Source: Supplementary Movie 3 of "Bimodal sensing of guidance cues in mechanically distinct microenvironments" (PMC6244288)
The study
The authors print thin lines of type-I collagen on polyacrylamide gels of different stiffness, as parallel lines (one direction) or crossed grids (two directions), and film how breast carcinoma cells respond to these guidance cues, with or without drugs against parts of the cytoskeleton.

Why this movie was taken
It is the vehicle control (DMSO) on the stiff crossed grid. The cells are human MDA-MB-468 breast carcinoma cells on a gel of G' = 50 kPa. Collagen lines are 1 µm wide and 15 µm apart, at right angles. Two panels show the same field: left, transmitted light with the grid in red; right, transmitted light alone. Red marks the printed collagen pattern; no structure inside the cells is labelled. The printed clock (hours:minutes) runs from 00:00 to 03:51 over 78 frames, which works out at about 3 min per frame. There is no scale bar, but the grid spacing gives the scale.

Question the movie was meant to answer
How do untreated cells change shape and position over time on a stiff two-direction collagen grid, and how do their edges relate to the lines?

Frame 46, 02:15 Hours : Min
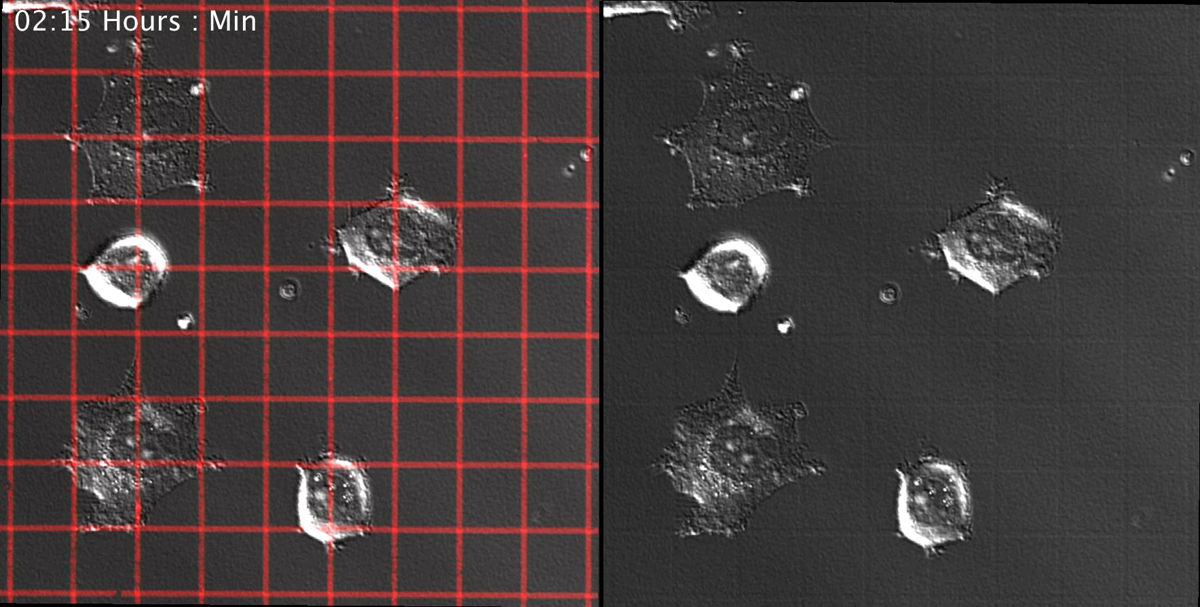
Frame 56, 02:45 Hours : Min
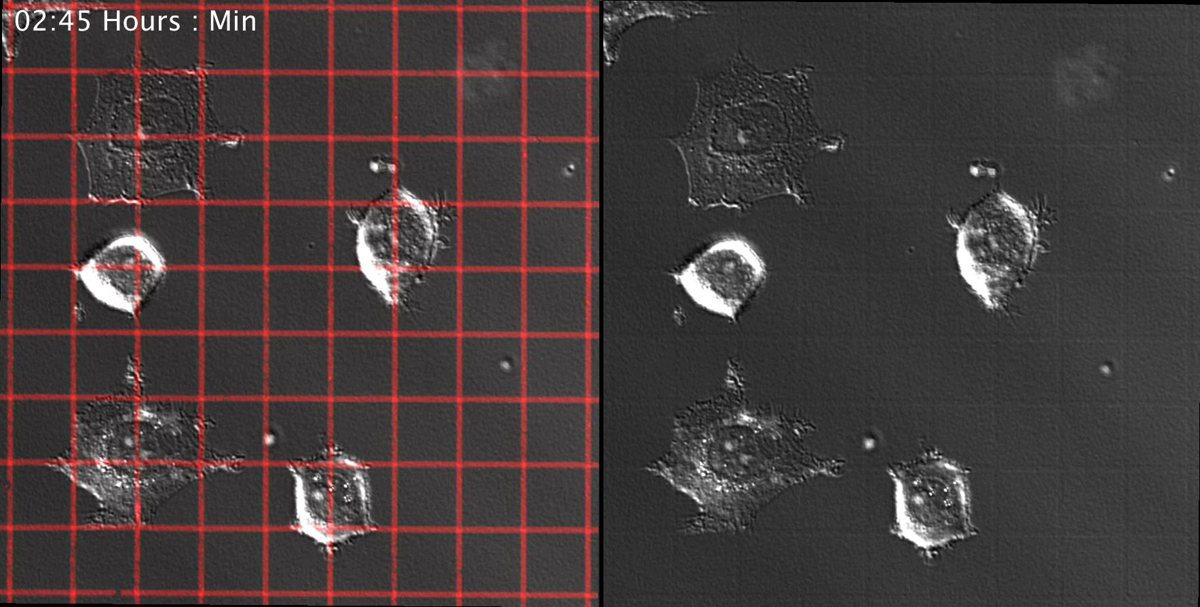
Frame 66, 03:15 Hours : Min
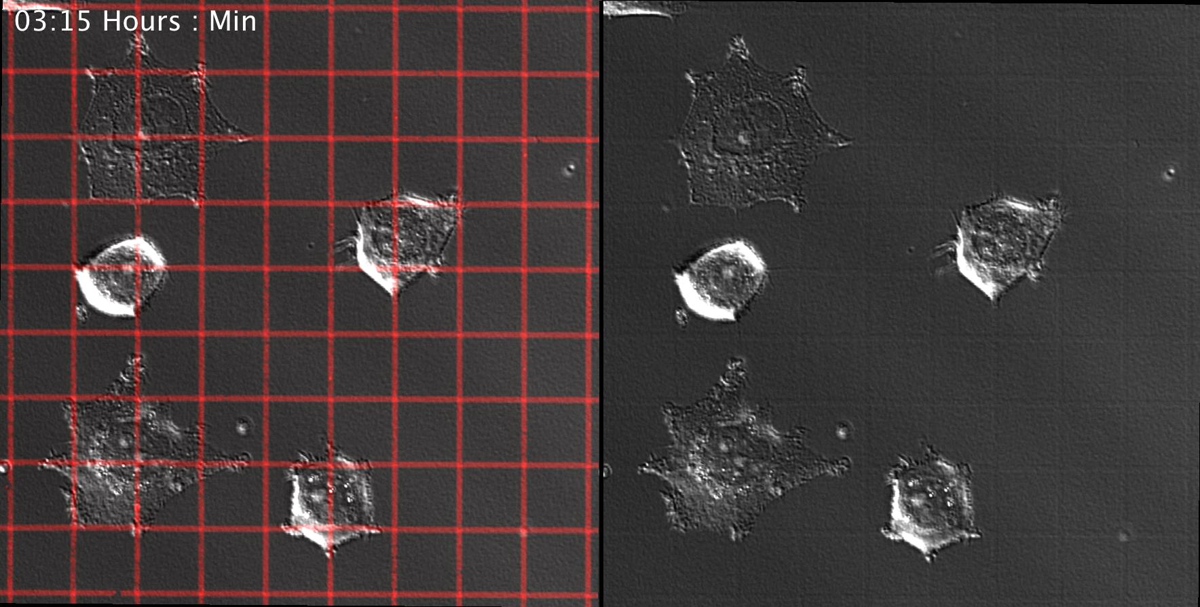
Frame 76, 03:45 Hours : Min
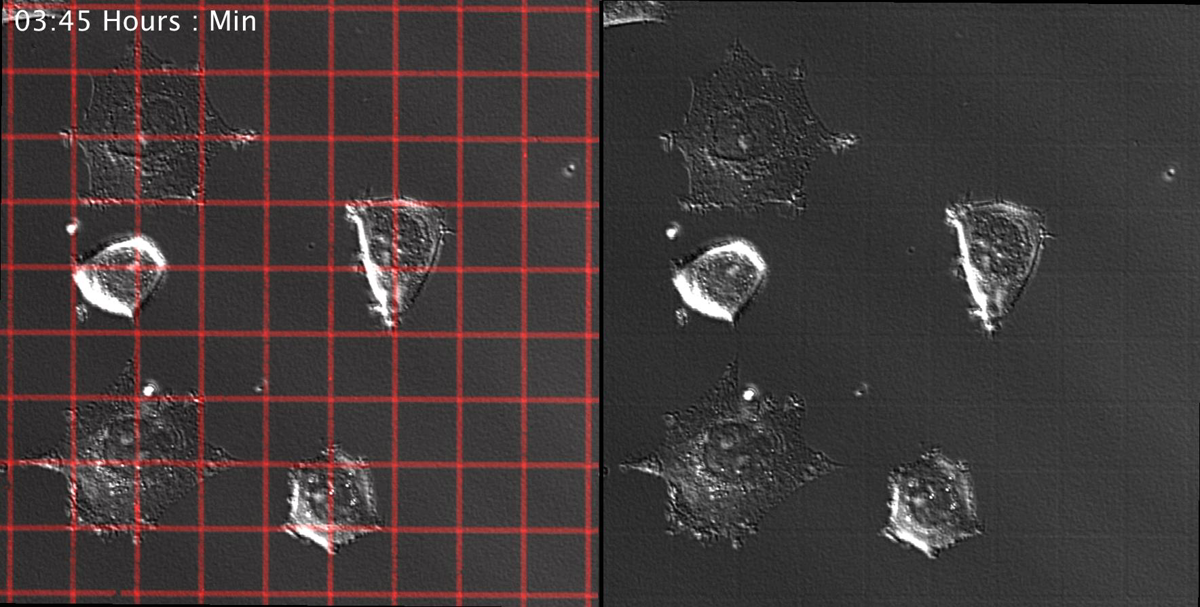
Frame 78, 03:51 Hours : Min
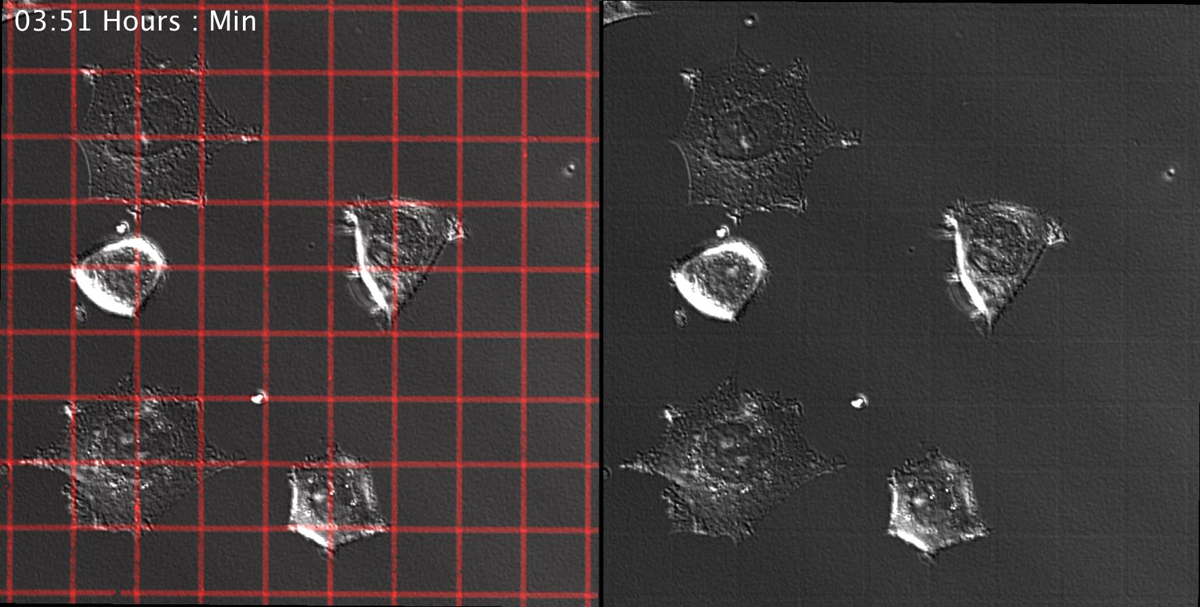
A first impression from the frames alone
Protrusion switches from a fringe all round to one or two large tufts that move between corners. Seen: until about 01:57 the margin bears spikes and small blebs nearly everywhere. At 02:03 most of the edge is smooth and activity is concentrated in one ragged right-hand front. Later activity appears mainly at the top (02:18), upper left and bottom (02:24), bottom (02:36), right (02:45-03:09), bottom (03:24) and right (03:51). Established: membrane tension and limited activators can make protrusions compete within a cell. Inference: this looks like symmetry breaking followed by serial sampling of lines, possibly because rising cortical tension allows protrusion at only one or two sites. The two tufts together at 02:24 show that the exclusion is not absolute, and fine spikes continue elsewhere.

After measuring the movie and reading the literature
One cell's spiky rim gives way to tufts
In one of five measured cells, a spiky rim gave way at about two hours to a smoother edge with usually two or three ragged tufts near collagen lines, and we found no sign, within limited power, that the tufts exclude one another.

One of five measured cells on the stiff collagen grid changed how it protrudes. To about 01:57 its margin bore spikes and small blebs nearly all round. From frames 41-43 long stretches smoothed, and ragged tufts then came and went at several places.

The change is measurable in that cell. Effective protruding sectors fall from 13 of 24 to 8.3, the smooth share of the edge rises from 0.24 to 0.33, and total protrusion area stays similar. A change-point test corrected for choosing the split puts it at 39-41 (p=0.004 and 0.0003). Three neighbours show no change point and a fourth only a weak one at frame 73. A contaminated texture measure saw nothing and one segmentation setting lost the sector result. 'One or two tufts' is too strong: two or three usually coexist.

The competition idea was not supported. Sites in this cell are neither anticorrelated nor unusually steady in sum. The same test detects an imposed shared budget every time at moderate strength, but only 19 of 30 times when weak, so weak competition remains possible. No angular separation shows clear exclusion; the top site persists slightly more than chance (p=0.058).

The cause is untested. The cell shrank by about a fifth around and after the change, and smaller area went with smoother edges, as expected if edges were pulled taut between line contacts. But when it respread the fringe did not return, and the edge smoothed beside lines as well as between them. Partial retraction with roughly independent sites is my best guess, at about even odds; a lasting internal change is the main alternative. Large tufts do lie close to lines, but they did before too, and the enrichment is modest.

The source paper shows polygonal cells with tensed arcs between line anchors and 'tidal' protrusion-retraction along a line in control cells, called probing. In what I read it does not describe this transition or test site dependence. Kubow et al. reported protrusions guided independently along fibres; seesaw competition is known in other cells on networks. What remains new is a single-cell, uncaused transition and a negative test of limited power: a modest case of known behaviour.

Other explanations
1. Competition through membrane tension or a limited activator (first reader), about 15%. For: protrusion concentrates while its total stays similar; near-significant persistence of the top site (p=0.058). Against: no anticorrelation between sites in the angular cell; in the bottom cell sites vary together (8 sites, variance ratio 1.76, p_high 0.004), and LL and UL at 6 sites also have positive lag-0 means (0.20, 0.15), although shared segmentation noise could create that and mask weak competition. Both ends of Movie 2 cells often carry tufts together (by eye).
2. A lasting internal change, e.g. adhesion maturation or a Rho/Rac or actin-nucleator shift, independent of area, about 20%. For: the change persists through respreading. Against: no marker; four neighbours lack it at frame 40.
3. Polarity symmetry breaking, about 5%. Against: the dominant site wanders and no lasting front is seen.
4. Damage or stress of this cell, about 6%. For: it contracts and brightens, 1 of 5 cells. Against: it respreads.
5. Focus, drift or segmentation artefact, about 4%. Against: stable background, neighbours unchanged, visible by eye.

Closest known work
NEAREST: PMC6244288 (source, opened): same cells and grid, tidal protrusion-retraction on lines, taut polygonal edges. Left as new: the timed rim-to-tufts change (1 of 5 cells) and a null test for exclusion between sites.
PMC5662575 (opened): HT-1080 protrusions follow local fibres 'independently of one another'. Same idea as the null here; different cell and fibres, no rim-to-tuft change in the passages read.
PMC12757058 (opened): macrophage and HUVEC arms on hexagonal networks compete in seesaw oscillations. Nearest to the first reader's mechanism; not detected here.
PMC4900667 (abstract only): membrane tension limits actin assembly in neutrophils.
PMC6226003 (abstract only): Arp2/3-dependent lamellipodia compete with aligned protrusions; related contact-guidance platforms.

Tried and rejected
Texture energy: no change, contaminated. Competition tests at 6 and 8 sites, shifted bins, lags 0-2, and by angular separation: null in the angular cell. 'Protrusion left only at line exits': weakened, since enrichment rises only 1.25 to 1.34 and the edge smooths beside lines too. 'Smaller area causes the change': weakened, since the fringe does not return on respreading. My earlier statement that smoothing precedes most of the shrinkage is withdrawn: by measurement they overlap over frames 41-44. First tracking lost frames 1-19; redone, recovering 16 early frames. Not run: perimeter tests in the other movies; tests needing tension, adhesion or Rac signal.

